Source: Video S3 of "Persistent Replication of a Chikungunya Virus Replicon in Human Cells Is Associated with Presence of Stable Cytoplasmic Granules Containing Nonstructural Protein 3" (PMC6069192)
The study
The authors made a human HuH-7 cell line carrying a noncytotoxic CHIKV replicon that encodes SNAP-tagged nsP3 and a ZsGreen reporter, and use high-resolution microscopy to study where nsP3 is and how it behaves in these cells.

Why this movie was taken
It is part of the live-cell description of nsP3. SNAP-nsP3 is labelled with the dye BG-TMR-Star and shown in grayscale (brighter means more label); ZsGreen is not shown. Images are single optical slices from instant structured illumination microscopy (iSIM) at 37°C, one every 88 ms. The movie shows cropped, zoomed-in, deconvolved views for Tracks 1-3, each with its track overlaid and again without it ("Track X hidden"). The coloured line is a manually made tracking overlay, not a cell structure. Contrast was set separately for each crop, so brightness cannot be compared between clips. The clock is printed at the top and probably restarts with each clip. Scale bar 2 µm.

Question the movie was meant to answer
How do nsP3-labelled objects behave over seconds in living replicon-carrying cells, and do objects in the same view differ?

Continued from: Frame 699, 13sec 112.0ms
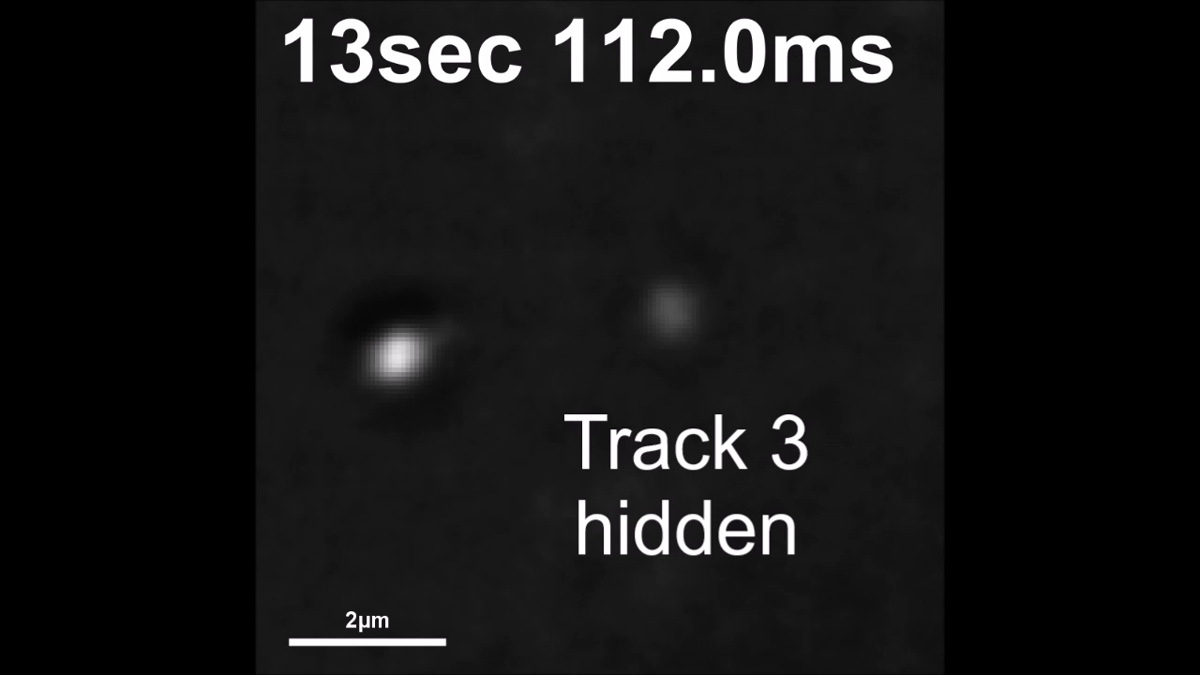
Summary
In these replicon-carrying HuH-7 cells, nsP3 occupies a dim cytoplasmic pool and compact assemblies that switch individually between anchoring, pausing and directed travel, probably through intermittent attachment to microtubule motors; neither motors nor filaments are labelled. In Track 1, a small, dim assembly ran at about 2 µm/s, passed an isolated granule with little slowing (2.6–3.5 s), stalled with a short back-step beyond it (4.0–4.8 s), crossed an oncoming assembly on the same route (5.0 s), stalled again at a resident spot (5.8–6.9 s), and probably reached the edge of the nsP3-rich mass by about 8.4 s, though the clock hides part of that last leg. In Track 2, another small assembly curved around a stationary granule at about 1.3–1.5 µm/s until 2.0 s, slowed, bridged to that granule's side by 2.8 s and had largely detached by 3.4 s. In Track 3, a compact granule ran 3 µm at 0.5–0.6 µm/s, slowing after about 4.3 s, shuttled until about 11 s, then turned away while dimming. Overall fading is probably photobleaching; faster brightness changes suggest movement through the optical slice.

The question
The movie clearly shows that nsP3 objects in one view differ. In Track 1, the traveller crosses micrometres while the isolated granule stays within about 0.1 µm (0, 5.279 and 8.623 s), and two assemblies run in opposite directions on one path (3.5–5.3 s). In Track 3, the tracked granule ends about 2.8 µm from its start, its neighbour about 0.3 µm (0 and 13.2 s; hidden-track replay to 13.112 s). Track 2 repeats the contrast (0 to 2.816 s). Single assemblies also change behaviour, running then pausing (Track 3, 6.423 to 11 s). It answers only partly how they move: persistence and two-way traffic favour motor transport, but no cause was tested, and three hand-picked tracks cannot give the mobile fraction.

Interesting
1. nsP3 traffic runs both ways along one route. An untracked assembly comes from the side of the nsP3-rich mass at about 2 µm/s (3.5–5.3 s), overlaps the Track 1 traveller at 5.0 s, and both re-emerge. The opposite runs are clear; that they cross rather than swap places is the simplest reading. Opposing motors on one microtubule, or a bundle, could explain it. Imaging with microtubules labelled, and with dynein or kinesin inhibited, would test this.

2. Meeting another nsP3 assembly does not always stall a traveller. Track 1 hardly slows at the isolated granule and pauses at the resident spot, which the oncoming assembly had passed without pausing; Track 2 slows beside a faint body (2.0–3.4 s). Brief binding may occur only sometimes, perhaps allowing nsP3 exchange, which is a guess. Photoactivating nsP3 in one assembly would test it.

3. The compact granule runs at about a quarter to a third of the dim travellers' speeds. Drag, cargo size or a different motor could explain this. Confidence is low with three tracks in different crops. Unbiased volumetric tracking of speed against size, with nocodazole, would test it.

4. The bright Track 3 granule rotates about 25° together with its side projection (0 to about 6.5 s), while hardly travelling. This suggests a joined body on a local tether. Confidence is moderate, since fading saturation may alter its shape. Unsaturated imaging with membrane, G3BP and viral RNA labels, followed by correlative electron microscopy, could identify the projection and anchor.

